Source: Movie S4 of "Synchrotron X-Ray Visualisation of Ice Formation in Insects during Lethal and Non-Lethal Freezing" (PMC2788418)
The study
The authors use synchrotron phase-contrast X-rays to film ice forming inside intact fly larvae, and compare diapausing Chymomyza amoena, which can survive freezing, with non-diapausing C. amoena and Drosophila melanogaster, which cannot.

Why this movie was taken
It is the D. melanogaster example (feeding third-instar larva, wild-type Berlin K) of freezing at a relatively high sub-zero temperature; freezing began at −4.2°C. The larva hangs from a thermocouple (the dark object) in an air-filled chamber cooled at 0.5°C per min. No dye or marker is used; the air-filled tracheae are clearly visible, but many soft tissues cannot be told apart. Left: X-ray image, a 2D projection through the body. Right: subtraction image, white where a frame differs from the one before; movement of the larva also shows there. Captured at about 3.3 frames per s, played at 9 (about 3× speed). No clock or scale bar in the frames.

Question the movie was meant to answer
Where and how does ice form inside the larva, and do the body and its internal structures change as it freezes?

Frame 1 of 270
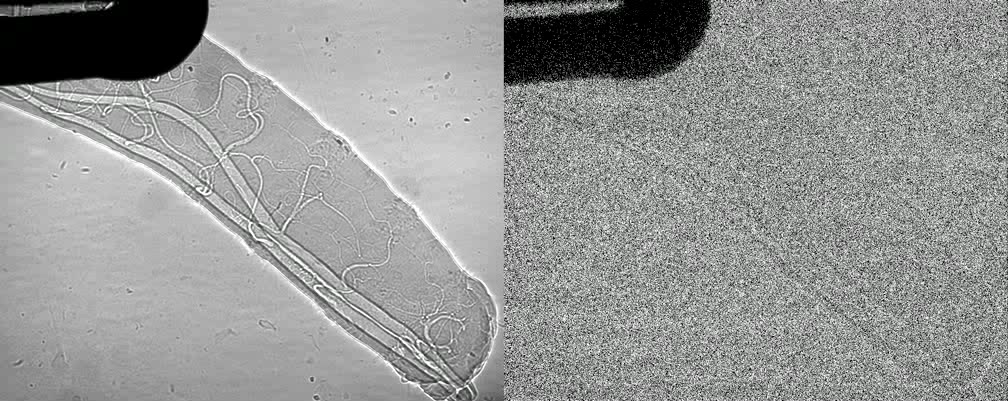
The larva is still fluid inside and motionless, with its body water probably supercooled, meaning liquid below its melting point because no ice crystal has yet seeded it. A fly larva is essentially a cuticle-bound sac of haemolymph, an open circulation bathing gut, fat body, muscle and brain. Because that fluid is continuous, ice that starts in one place could spread through the whole body cavity. Air reaches the tissues through tracheae, cuticle-lined tubes that stand out here because air and water refract X-rays differently. Two wide longitudinal trunks run side by side and converge at the free end, probably at the posterior spiracles, and finer, looping branches leave them for the organs.

The trunks are open and smooth-walled, the branches are sharp, and the soft tissue between them is evenly grey, with no crystal edges or fronts. The subtraction image shows only noise over the body, so neither ice growth nor movement is detectable. At these temperatures, stillness fits chill coma, in which cold silences nerve and muscle, though one frame cannot prove it.

The experiment asks where ice appears, how it travels, and whether it deforms the body and tracheae of a species that does not survive freezing.

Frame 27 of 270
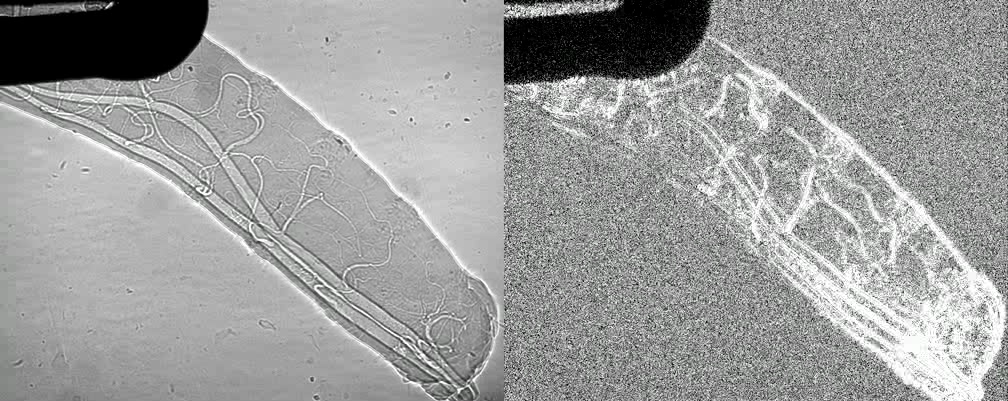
After several seconds of near stillness, the larva's body abruptly shifts, though no ice front can yet be seen inside it. The subtraction image stays close to noise until a faint trace appears along the trunks, then suddenly outlines the cuticle, both trunks and their branches. Because these lines retrace structures already there, they report displacement. The signal is strongest toward the free end and weaker near the thermocouple, as expected if the body swings or stretches from its attachment.

Two causes fit. Muscle may have contracted, which would argue against the complete chill coma I suggested earlier. Alternatively, ice may have just nucleated out of view, behind the thermocouple or beyond the field, and its roughly 9% expansion pushed fluid through the haemocoel and moved the rest. The dense signal at the free end could hide early ice, but it also coincides with crowded tracheae. In the direct image the tracheae remain open and continuous and the soft tissue evenly grey, so the displacement is slight and has caused no visible damage.

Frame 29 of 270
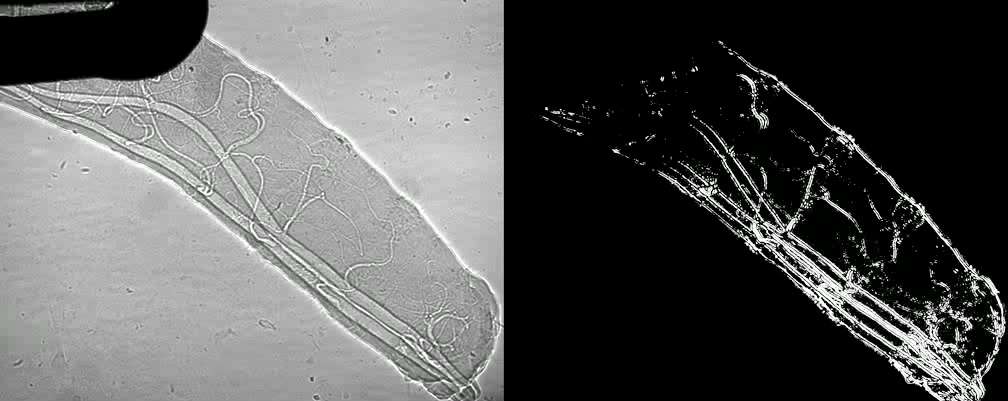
The larva keeps being displaced for at least two more frames, about 0.6 s, so this is a sustained shift rather than a one-frame jolt. Motion first extends into the tissue and tracheae beside the thermocouple, then the strongest signal again lies along the trunks and cuticle toward the free end. The free half is carried mainly sideways, away from the trunk-bearing flank and by about 2% of the body's width, while tissue beside the thermocouple hardly moves, so the body is bending or swinging from its attachment.

Slow muscle shortening, or fluid pushed by ice growing out of view, could do this. Ice gains a little weight because the tissue between the thermocouple and the inner trunk turns faintly grainy in the last frame, having been smooth until then, though this is still too slight to call crystals. The dark background in the subtraction image reflects rescaling, not a change in the larva. Spaces between the tracheae remain mostly dark there, with no advancing front. The tracheae remain open and the shift is small.

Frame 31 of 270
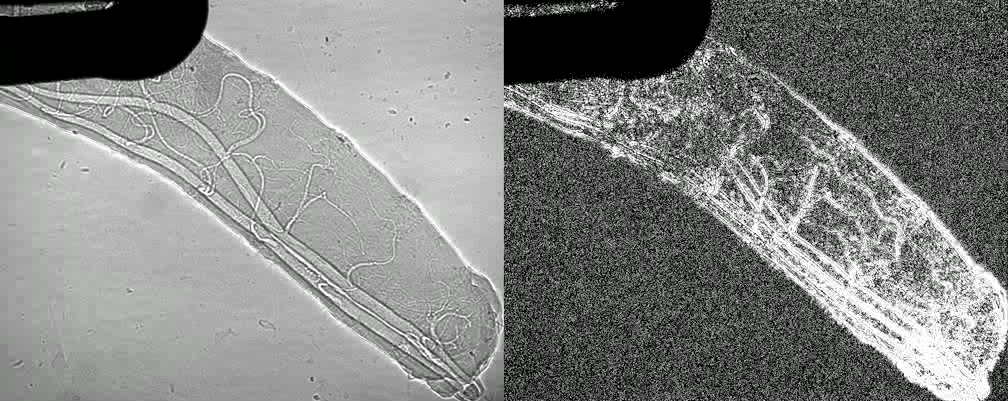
Ice is probably already appearing in the tissue beside the thermocouple, while the larva's displacement reaches its fastest pace so far. The formerly smooth tissue between the thermocouple and the inner trunk now carries fine, needle-like grain, whereas tissue farther toward the free end stays smooth. That suits haemolymph or tissue crystallizing first near the attachment, although blur from movement makes the faintest grain uncertain.

Over these 0.6 s the free half roughly doubles its sideways shift, to about 4% of the body's width, and the trunk-bearing side is drawn along the body more than the opposite side. The body is therefore bending from its attachment. Ice that expands by about 9% and pushes fluid through the haemocoel would do this, and its coincidence with the new grain now favours ice over a muscle contraction, without excluding one.

In the subtraction image, the cuticle, trunks and branches still give the strongest signal, and the apparent brightening of the whole body comes with rescaling. Grain near the thermocouple is clearer in the direct image because displacement dominates the subtraction. The tracheae keep their width and course.

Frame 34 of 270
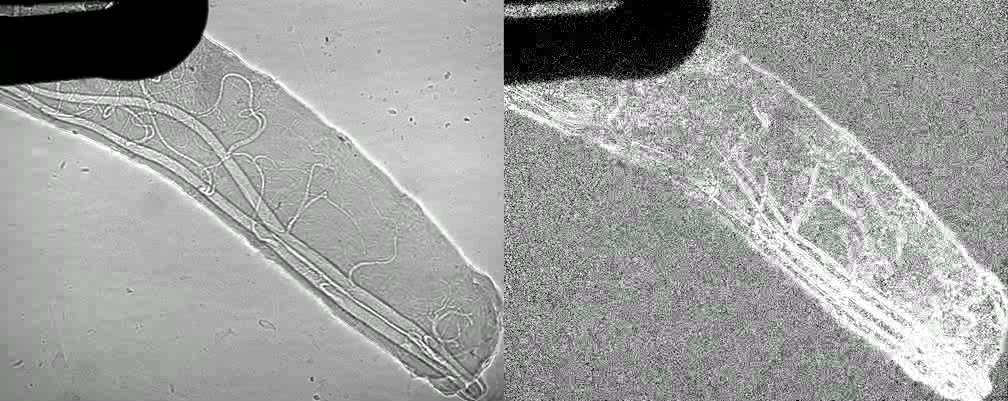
The larva is still being displaced, more slowly than a moment ago, while fine grain that is probably ice persists and coarsens beside the thermocouple. Over this further 0.9 s the difference signal keeps retracing the cuticle, both trunks and their branches, strongest toward the probable posterior spiracles. The free half continues to swing away from the trunk-bearing flank, reaching about 5% of the body's width. The final overall brightening also lifts the empty air around the larva, so it reflects rescaling, not freezing across the body.

The displacement has now lasted nearly 3 s. That persistence, together with crystals in the nearest visible tissue, fits ice steadily expanding and pushing haemolymph along the haemocoel. A slow, cold-weakened contraction or relaxation of body-wall muscle could still add to it.

Farther from the thermocouple the tissue between the tracheae stays evenly grey and no edge advances through it. The trunks remain open and of unchanged width, including where the grain overlies the inner trunk, so neither ice nor the bending has visibly compressed the airways.

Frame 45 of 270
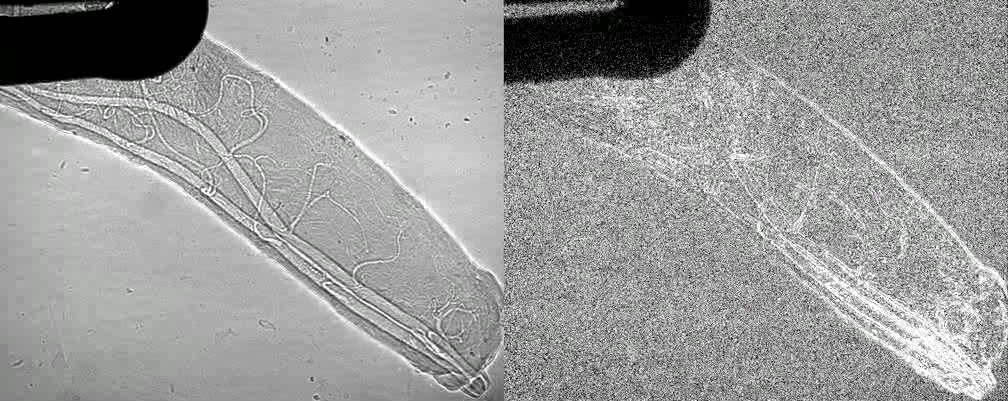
Ice is probably spreading out from beside the thermocouple while the larva's displacement slows over these 3.3 s. The grain there deepens into a feathery texture that now covers tissue on both sides of the inner trunk. In the subtraction image this region shows diffuse speckle even as the nearby cuticle trace dies away. Bending alone should not leave that pattern, whereas crystals replacing haemolymph, and perhaps organ water, would.

The displacement signal fades steadily and lasts longest where the trunks converge on the probable posterior spiracles. By now the free half has swung about 9% of the body's width toward the flank away from the trunks, and the trunk-bearing side near the thermocouple has stretched while the opposite flank has not. The body is also about 2% wider there, as expected if ice adds volume.

One unexplained detail lies ahead of the texture. A few bright, curved streaks have appeared beside the inner trunk near the forked branch in mid-body. They could be needle-like crystals growing in advance, or folds in gut or muscle made by the bending. The trunks stay open.

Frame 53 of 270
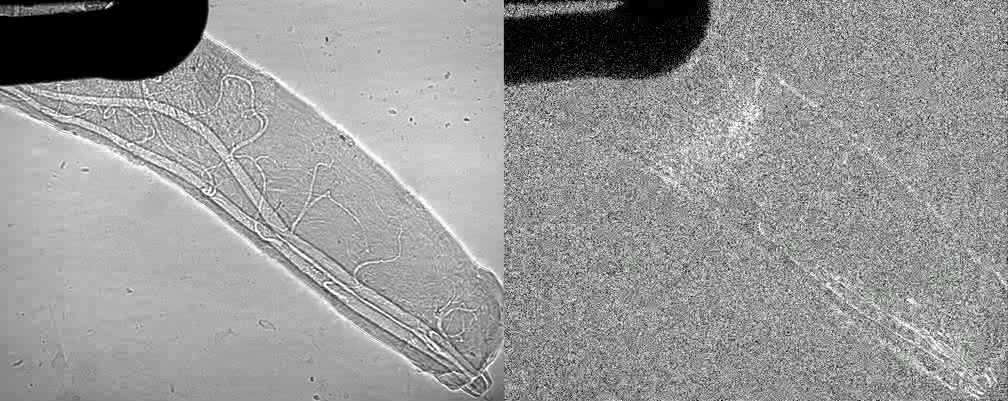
Ice is now probably advancing through the larva from the thermocouple end as a recognizable front. Over about 2.4 s the diffuse patch narrows into an oblique band across much of the body's width. Tissue on its thermocouple side falls quiet as the band shifts toward the free end by about a fifth of the body's width. Bending would retrace the cuticle and tracheae, whereas this band fills the tissue between them, as expected if crystals are converting haemolymph, and perhaps organ water, at a moving front. Behind it the direct image shows feathery tissue that changes little, which fits frozen material.

The body's displacement fades sharply over the last second and persists mainly beyond the band, along the trunks near the probable posterior spiracles. Ice pushing fluid ahead of it is therefore the likelier cause of the earlier movement, although its weakening while ice advances leaves muscle relaxation possible. The trunks remain open and continuous even where the band crosses them, so ice has not visibly crushed them.

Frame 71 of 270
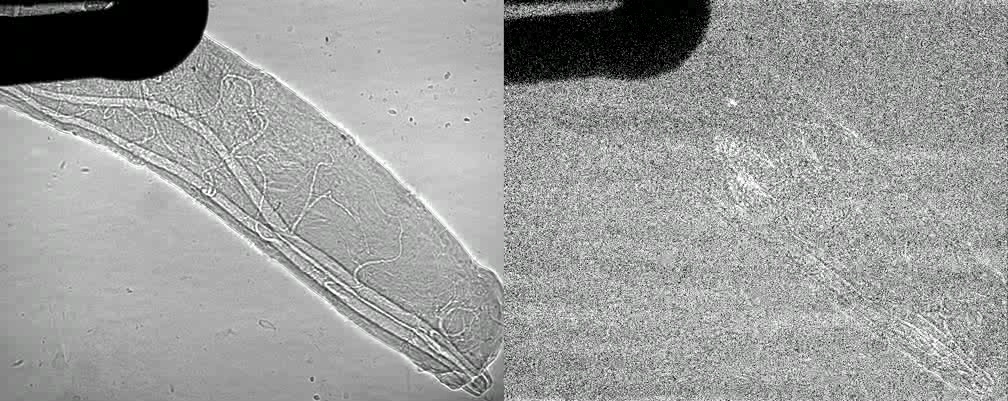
Ice probably keeps advancing from the thermocouple end at about its earlier pace, but in patches rather than as one even front. Over about 5.5 s the leading edge moves about a seventh of the visible body length, and tissue behind it turns feathery. The oblique band meanwhile breaks up. Activity first contracts toward the flank away from the trunks, then patches appear beside the trunks behind the leading edge, including a brief ring-shaped one. Haemolymph may freeze around organs such as gut or fat body, which then freeze later or shift. Because the image is a projection, the patches could also lie at different depths, so I cannot assign the ring to an organ.

The cuticle beside the active zone keeps shifting, as local expansion would produce, and near the end the trace runs well toward the free end. Weak movement of the trunks toward the probable posterior spiracles also persists, favouring continued pushing by ice. A strong flash near the posterior tracheal coil lasts about 1 s but leaves no feathery tissue, so it is not good evidence of a second freezing site. The trunks remain open, with no obvious narrowing.

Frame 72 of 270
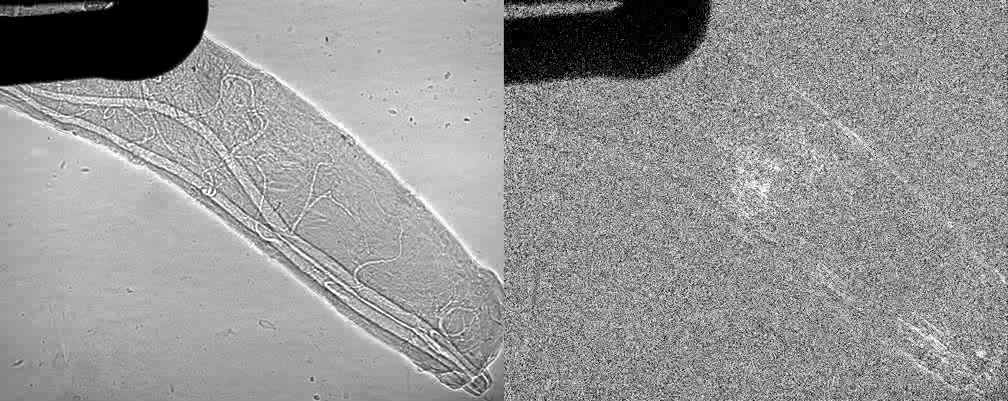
Over this single 0.3 s step, ice probably keeps growing in patches beside the inner trunk, with no clear forward jump. The streaked patch there becomes a broader, diffuse cluster spilling over the fine branches, while the small spots nearer the thermocouple fade. That suits crystals filling tissue or haemolymph locally, but the change is close to frame-to-frame flicker, so I would not read a speed from it.

The body wall is still moving too. The cuticle on the flank away from the trunks keeps a thin trace that runs from the active zone well toward the free end, as it did shortly before, and the trunk walls near the probable posterior spiracles also still show. Tissue between these lines stays quiet, so this is displacement rather than ice, perhaps because expansion upstream pushes unfrozen haemolymph and slightly bulges or bends the flexible wall. A weak muscle movement could look the same. The tracheae remain open and unchanged in width.

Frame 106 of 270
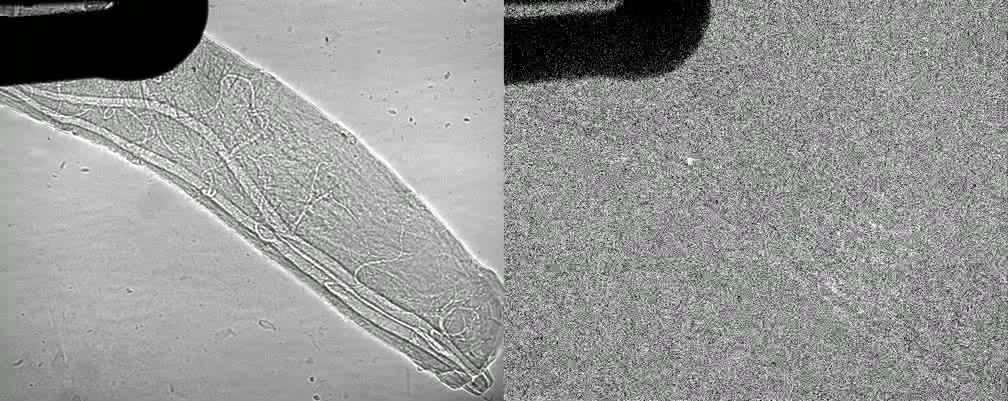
Ice has probably advanced well toward the free end, as the zone of change moves nearly a third of the visible body length in roughly 10 s, at a fairly steady pace. The direct image supports this: mid-body tissue behind that zone has turned from fairly even grey to streaked and feathery, as expected if crystals and the remaining concentrated fluid refract X-rays differently. The fine tracheal branches there are harder to trace. The body also widens by 2-3% where the zone passes, but not yet farther back, as local expansion would produce.

A second kind of event now trails the zone. Compact spots light up in tissue it has already crossed, and over about 1.5 s several appear in turn along a line near the looping trachea by the thermocouple. Late-freezing pockets could pass ice from one to the next, but a trachea jolted or losing its air in stages would look similar.

At only modest supercooling, released latent heat probably limits growth; a D. melanogaster larva freezing at −21.6°C in the same study finishes its visible activity in about 4 s. The main trunks remain open.

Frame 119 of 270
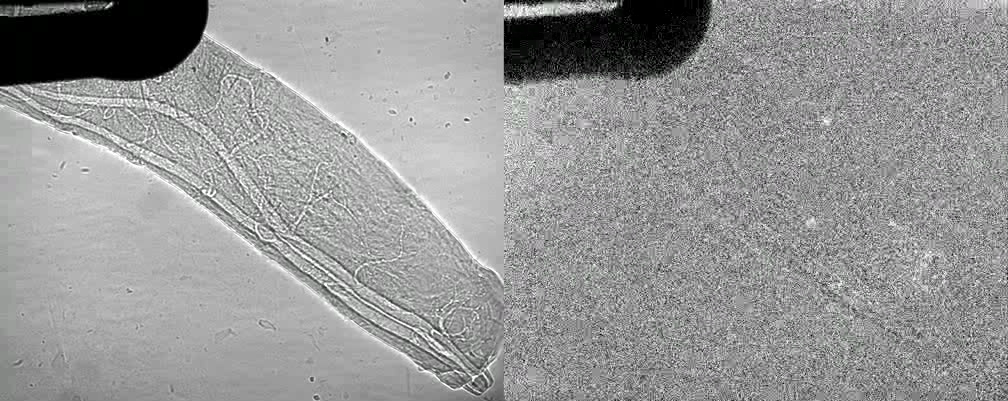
Ice probably keeps creeping toward the posterior on the flank away from the trunks, but covers only a small part of the body length in about 4 s. The main zone of change begins as streaks along that flank, then becomes a loose, partly ring-shaped patch between the looping fine branch and the posterior tracheal coil. Feathery texture now reaches the tissue around that branch, while tissue nearer the coil still looks smoother and may be unfrozen.

Behind the zone, compact spots light up at scattered sites and mostly vanish by the next image shown. Several small pockets, perhaps individual fat-body cells or organ compartments, may be freezing abruptly after the surrounding haemolymph, as in tissues where ice forms outside cells first. Sudden tracheal shifts would look similar, and a spot beside the posterior trunks is equally ambiguous. The trunks stay open and the outline barely changes. The brightening by the thermocouple is a blocky video artefact, not new ice.

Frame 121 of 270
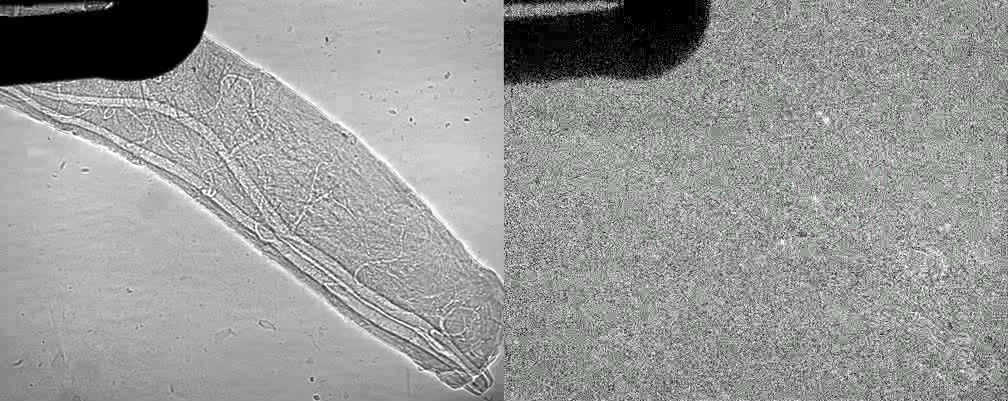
Ice probably continues to grow just short of the posterior tracheal coil, with no measurable advance over this 0.6 s. The loose ring-shaped patch between the looping branch and the coil remains in place, so a local volume may be freezing gradually, or ice may be working around an organ.

The posterior end also gives a brief nudge: the trunks and the tissue edges around the coil are outlined together, then fade to a weak trace. These lines retrace existing structures, so they report displacement, plausibly from nearby ice expanding against unfrozen haemolymph, though a small swing of the body would look similar.

Behind this zone, a compact spot reappears beside the body wall at nearly the same site, while others light up near the fine branches and inner trunk. The repeat suggests that at least one pocket changes in steps rather than freezing all at once, as I implied earlier, or that a small structure keeps shifting. The main tracheae stay open. The broad mid-interval brightening includes empty air, so it is not freezing.

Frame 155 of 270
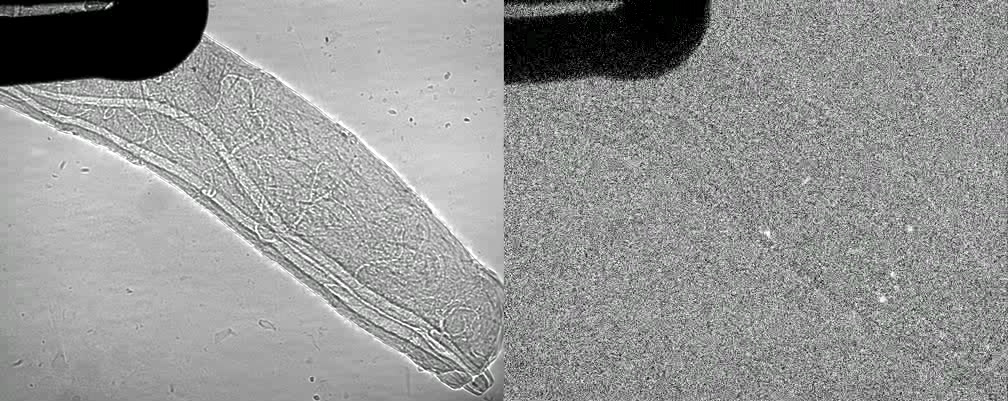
The larva has probably moved from ice spreading as a connected zone to small residual pockets freezing one by one. Over about 10 s the ring-shaped patch beyond the looping branch fades without a clear new front replacing it. Instead, compact spots light up at changing sites from mid-body toward the posterior coil, including several together at the end. Tissue around the looping branch now looks coarser, and the branch is harder to follow, consistent with crystals filling that region.

Most spots do not recur at the same site in the sampled images, favouring abrupt local events over the stepwise change I suggested. In other frozen tissues, extracellular ice can precede sudden freezing inside cells; fat-body cells are a candidate here, but cannot be identified. Tracheal jolts or gas expelled by ice could also produce spots.

Faint, intermittent traces along the posterior trunks suggest only slight displacement. The trunks remain open and the outline nearly unchanged, so neither shows gross damage.

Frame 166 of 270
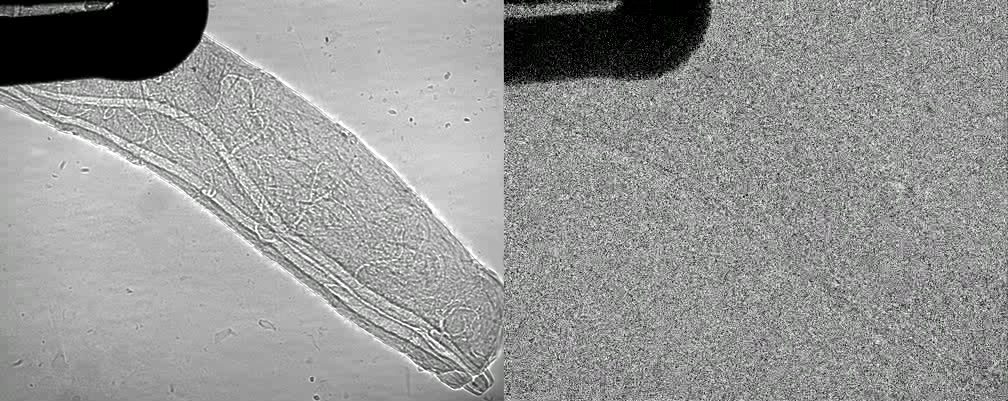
Small pockets in the larva are probably still freezing one after another, and here one event seems to set off its neighbours. Beside the fine mid-body branches one strong compact spot appears. It then splits, and over about 1 s two weaker spots move away from its site in opposite directions along one line, ending several spot-widths apart. Ice passing both ways between adjoining cells or lobules, perhaps of fat body, would do this. The line runs close to a fine trachea, so liquid, air or a jolt travelling along that tube would look similar. Either way, this softens my earlier view that the spots are mostly isolated, single events.

Other spots then appear toward the posterior, between the looping branch and the coil, at changing sites with no connected front. That suits leftover unfrozen compartments within tissue where the main ice has already passed. By the end almost no spots remain, but one quiet image cannot show that freezing is finished.

The trunks show at most a faint trace and stay open, and the outline holds, so these local events do not visibly deform the body.

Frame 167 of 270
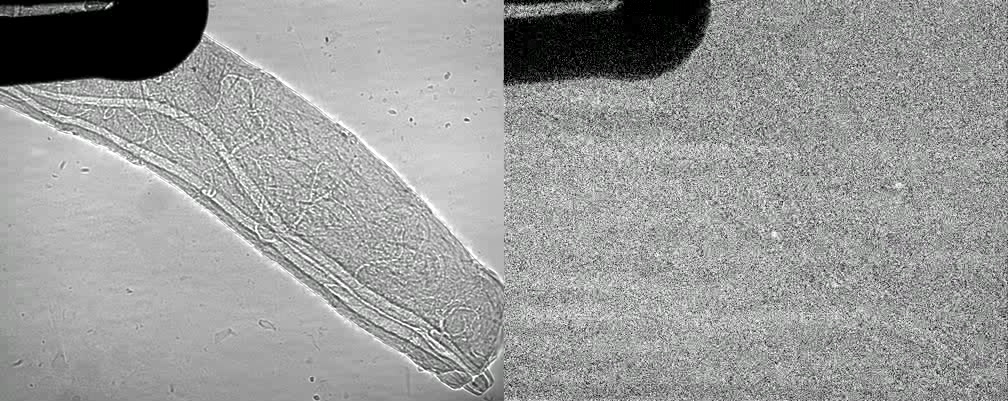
The larva is probably still freezing in a few leftover pockets, so the near-quiet image just before was a pause, not the end. Over this 0.3 s step, two compact spots stand out from the noise. One, at the body wall on the flank away from the trunks, was already faintly present and is now clearer, which suits a small volume of haemolymph or tissue changing over at least two frames. The other is new and lies where the inner trunk approaches the outer one, so a slight jolt of the tracheal wall is as likely there as ice.

A weak trace also runs along the posterior trunks, consistent with very slight displacement, perhaps from residual expansion. No front connects these sites, and the direct image shows the same coarse tissue texture, open trunks and steady outline. The broad horizontal bands cross empty air as well as the body, so they reflect beam or image fluctuation, not freezing.

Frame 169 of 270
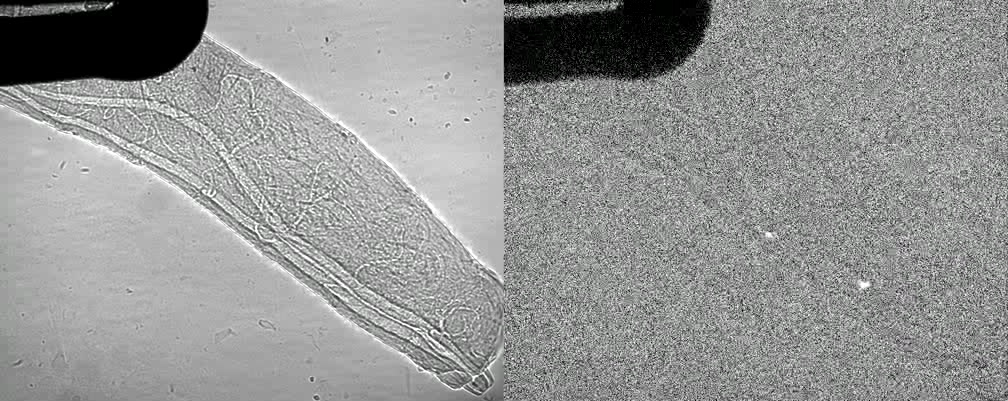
The larva is still changing at a few tiny sites, but the last activity now sits on the airways rather than scattered through the tissue. The body-wall spot has gone, while the one where the two trunks meet persists, briefly doubles and shifts very slightly toward the thermocouple. A stronger spot appears where the looping branch leaves the inner trunk and holds for two frames.

A spot seen in two successive subtraction images need not mean slow change, because one abrupt event during an exposure alters the difference on both sides of it. The spot at the looping branch therefore fits a single jolt or sudden freezing. The one at the trunk junction lasts three frames and moves, so it is more likely a change under way for a fraction of a second. Small pockets of haemolymph or tissue caught against the tracheae may be freezing and nudging the wall. Alternatively, a gas bubble or a little fluid may be moving in or beside the airway, which would explain a paired, shifting signal.

The trace along the posterior trunks has faded, so these events do not move the whole body. The trunks remain open and undistorted.

